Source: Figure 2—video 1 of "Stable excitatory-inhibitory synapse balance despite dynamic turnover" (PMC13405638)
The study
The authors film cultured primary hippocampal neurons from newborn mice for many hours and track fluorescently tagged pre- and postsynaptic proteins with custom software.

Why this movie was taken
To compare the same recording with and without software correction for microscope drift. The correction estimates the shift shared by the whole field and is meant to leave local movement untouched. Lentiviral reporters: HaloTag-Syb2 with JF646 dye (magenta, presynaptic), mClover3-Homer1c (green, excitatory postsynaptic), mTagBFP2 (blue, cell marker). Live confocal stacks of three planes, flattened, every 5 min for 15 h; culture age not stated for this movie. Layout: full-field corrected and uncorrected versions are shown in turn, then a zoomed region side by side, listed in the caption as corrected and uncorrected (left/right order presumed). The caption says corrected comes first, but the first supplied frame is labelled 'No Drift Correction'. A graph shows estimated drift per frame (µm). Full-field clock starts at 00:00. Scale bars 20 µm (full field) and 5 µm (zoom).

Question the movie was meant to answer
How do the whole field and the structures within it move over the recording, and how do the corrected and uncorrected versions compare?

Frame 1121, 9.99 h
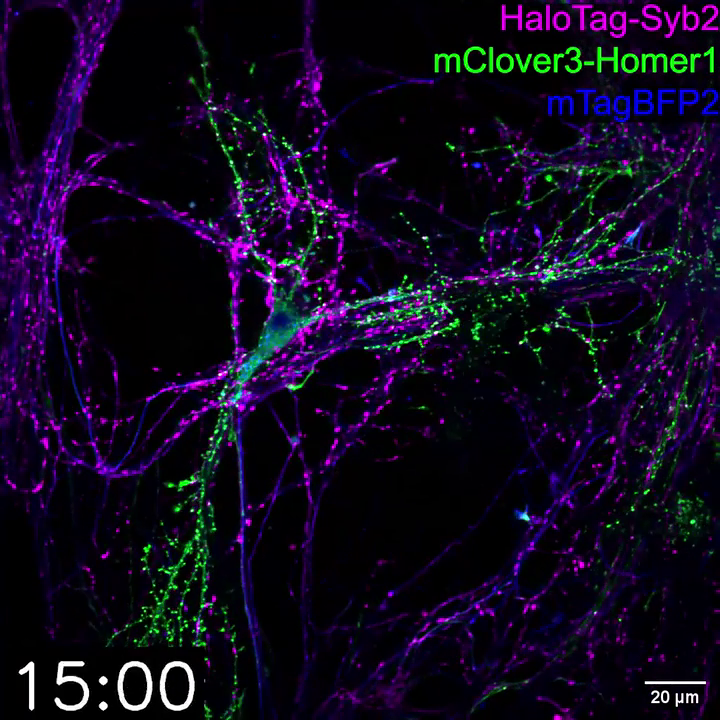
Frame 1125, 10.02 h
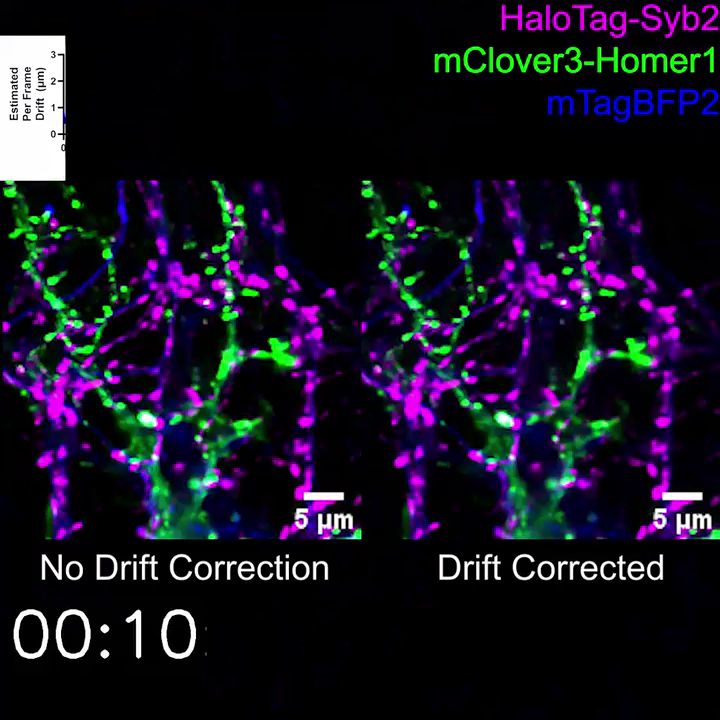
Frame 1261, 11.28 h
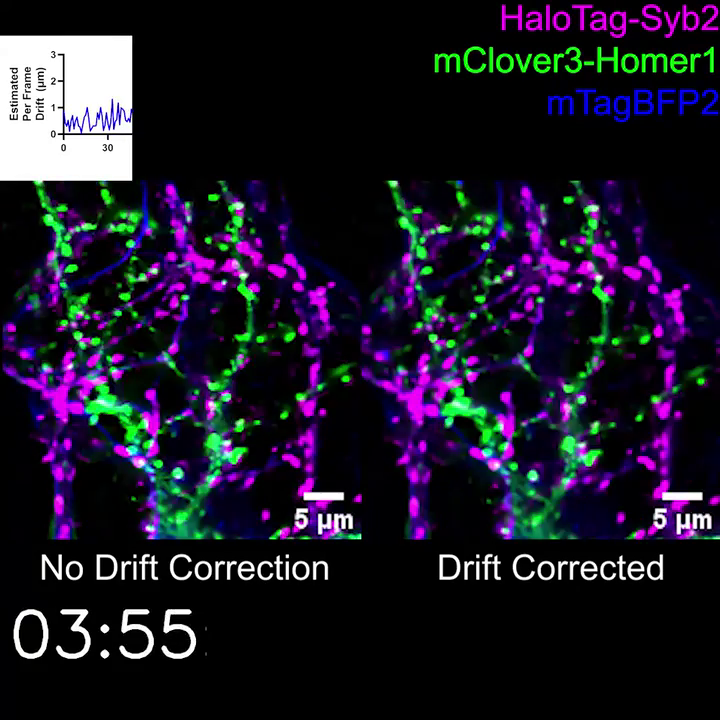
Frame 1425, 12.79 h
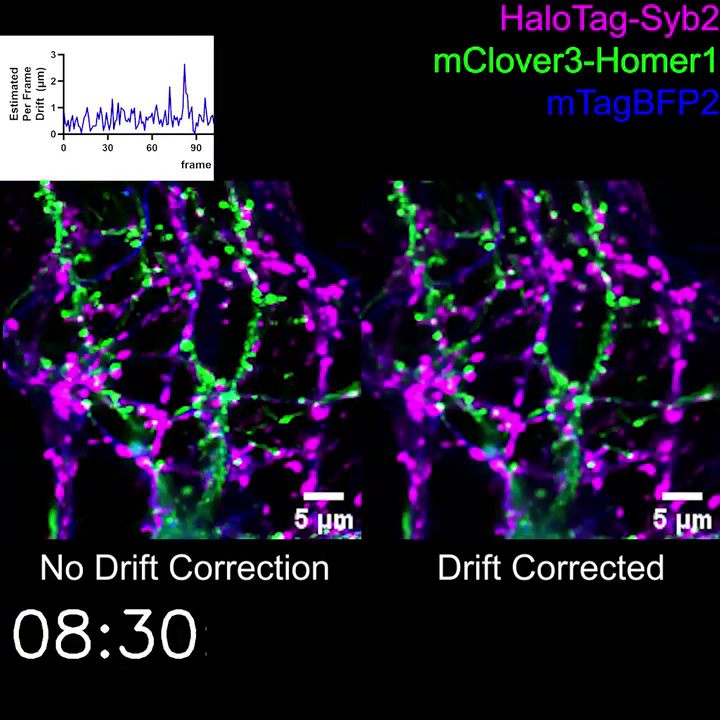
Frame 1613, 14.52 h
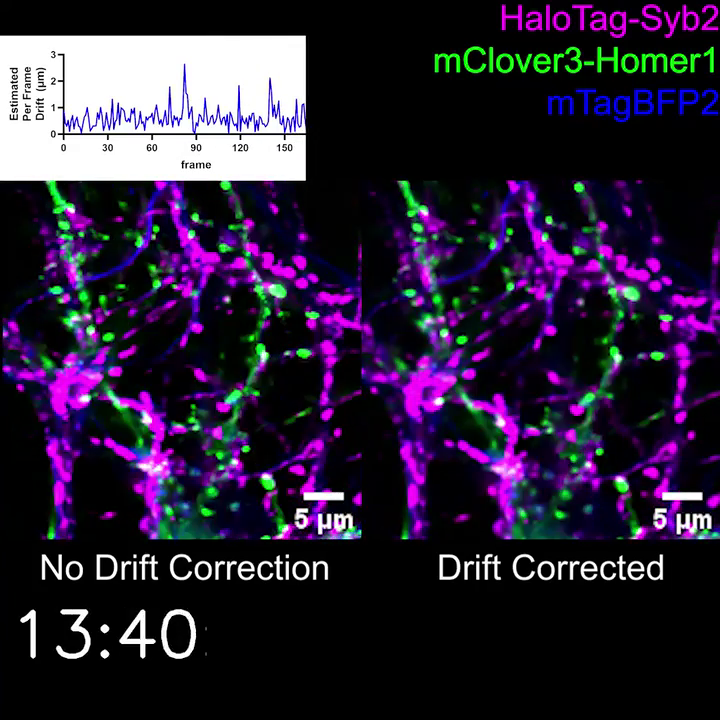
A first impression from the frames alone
A Homer1c-filled swelling travels outward along a dendrite and a side process fans out where it stops. Seen: the swelling gathers near the dendrite base at about 4:35–4:45, pauses, runs roughly 8 µm in 15 min, and a fan opens sideways at 5:50–6:05. A short protrusion remains at the spot at 8:30. Both views show it. Known: growth-cone-like actin waves run along neurites of young neurons at micrometres per minute. Inference: a slower, halting relative may carry postsynaptic scaffold down an already differentiated dendrite and seed a branch. If so, a mobile packet and not a local cue would set where the branch forms. Nothing here reports actin or volume, so a membrane or volume bulge passively filled with Homer1c is equally possible.

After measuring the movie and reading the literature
Bulge crawls along dendrite, then sprouts sideways
In one cultured mouse hippocampal neuron, a bulge full of a synapse scaffold protein crawled about 13 µm out along a dendrite in under an hour, stopped beside an existing protein cluster and became a lasting short side process, resembling the actin waves, actin blobs and dendritic growth cones already known in neurons.

What was not tested comes first: actin was not imaged, the blue marker is too faint here to report volume, and there is one clear event. Cause and mechanism are therefore inference.

The swelling itself is real. Between about 4:40 and 5:30 a Homer1c-filled body of 5-10 µm² moves outward along the right-hand dendrite. It pauses near 17 µm until about 5:10, covers 7.6 µm in 15 minutes and parks at 26-27 µm. Both views give one oblique streak among stationary puncta, so drift, focus or unrelated flares are poor accounts.

At the stop it spreads sideways. Continuous signal 1.8-4.5 µm to the right of the shaft is absent there for the first five hours, appears at 5:25 and lasts, with short breaks, to 15:00. This is a new, lasting side process, and stronger than the first reader claimed.

That the travelling body chose the site is weaker. A Homer1c cluster with a small bump sat there beforehand, and an existing side process was passed on the way. Three slower outward streaks on the sister dendrite left no evident lasting fan by eye, so the link holds in 1 of 4 shaft swellings.

Elsewhere on this neuron, 3 of 3 inspected tracks, picked from 16 candidates, are Homer1c-filled swellings that creep along or out of shafts and leave as growth-cone-tipped processes. The favoured reading is a growth-cone-like swelling that also contains Homer1c. Whether it lies within the shaft or is another process crawling on it is open: the shaft profile is broader afterwards but not brighter.

In 3 other movies automated counts gave no convincing repeat, but the detector did not return this event as one track and a small uninspected excess remained in one gephyrin movie, so absence is not shown.

Figures 1, 2 and 3 and both supplements to Figure 2 do not show or plot it. The paper's tracker, limited to small spots and 1 µm per frame, would lose such a body.

The nearest precedent is fly actin blobs, which stall where dendrites then branch. Growth-cone-like actin waves in young hippocampal neurites also widen the shaft and raise a volume marker. What is left as new is the setting, a mouse dendrite bearing synaptic markers, with a postsynaptic scaffold as cargo or filler, at lower apparent speed. Actin and volume probes at one-minute intervals would decide.

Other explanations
(a) Growth cone of a separate branch, from this or another Homer1c-positive cell, crawling on the shaft: about 25%. For: starts 2 µm off the traced axis; shaft profile widens from 1.3-1.5 to 2.0-2.1 µm after passage, as a trailing process would; free growth cones abound. Against: integrated shaft green does not rise (55 and 45 before, 53 after); no separate fibre resolved.
(b) A packet that sets where the branch forms (first reader's inference): 5-8%. For: process appears within one frame of arrival and persists. Against: 1 of 4 shaft swellings; pre-existing cluster and bump at the site; no chance rate across cells.
(c) Passive membrane or volume bulge without an actin engine: about 5%; the blue channel cannot test it.
(d) Drift, focus or projection artefact, or independent local flares: under 3%. Both views agree, neighbours stay still and sharp, one continuous streak.

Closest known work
PMC6168249 (opened), nearest: in Drosophila dendrites F-actin blobs about 3 µm long move both ways at about 1.4 µm/min and stall where branches emerge; 83% of new branches had a blob beforehand, 24% of stalls led to branching. Same: move, pause, stall, branch. Left as new: mouse dendrite bearing synaptic markers, Homer1c as filler or cargo, slower, process lasting hours.
PMC4805541 (opened): rat hippocampal DIV1-2 growth-cone-like actin waves, 2-3 µm/min, widen the shaft and raise a cytosolic volume marker, so a cytosolic protein would fill them. Differs: undifferentiated neurites.
PMC5741660 (opened): similar waves with filopodia and lamellipodia, 2-3 µm/min, no net elongation.
Flynn et al. 2009, PMC2845293 (not in the open collection; known by title as cited in PMC6168249): growth cone-like waves promote neurite branching. PMC6168249 also cites waves reaching dendritic ends.
PMC2666743 (not opened; abstract opening): Homer2 binds Cdc42 and drebrin, a possible scaffold-actin link.

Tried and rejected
One-dimensional peak tracking locked onto a static basal cluster; replaced by 2-D tracking. First full-field detector did not list the known event among printed tracks, negatives discarded. Second was too permissive. Third sees the swelling as blobs but links it to a neighbour; counts only suggestive: main 16 directed against shuffle mean 1.4 (max 4) at threshold 100, 47 against 36.5 (max 48) at 60; fig1v1 0 against 0.0 at 100, 2 against 1.3 at 60, 13 against 28.9 at 40; fig5v1 0 against 0.1 at 60, 4 against 0.4 (max 2) at 40; fig7v1 0 and 0.1 at 60, 1 against 1.2 at 40. Thus the main-movie excess vanishes at the lower threshold, and the one gephyrin excess was not inspected. Volume test through mTagBFP2 is underpowered. Side-process test lists 22 right-side episodes on 18 µm over 15 h, many of them fragments of the same few processes, so it is not a birth rate.

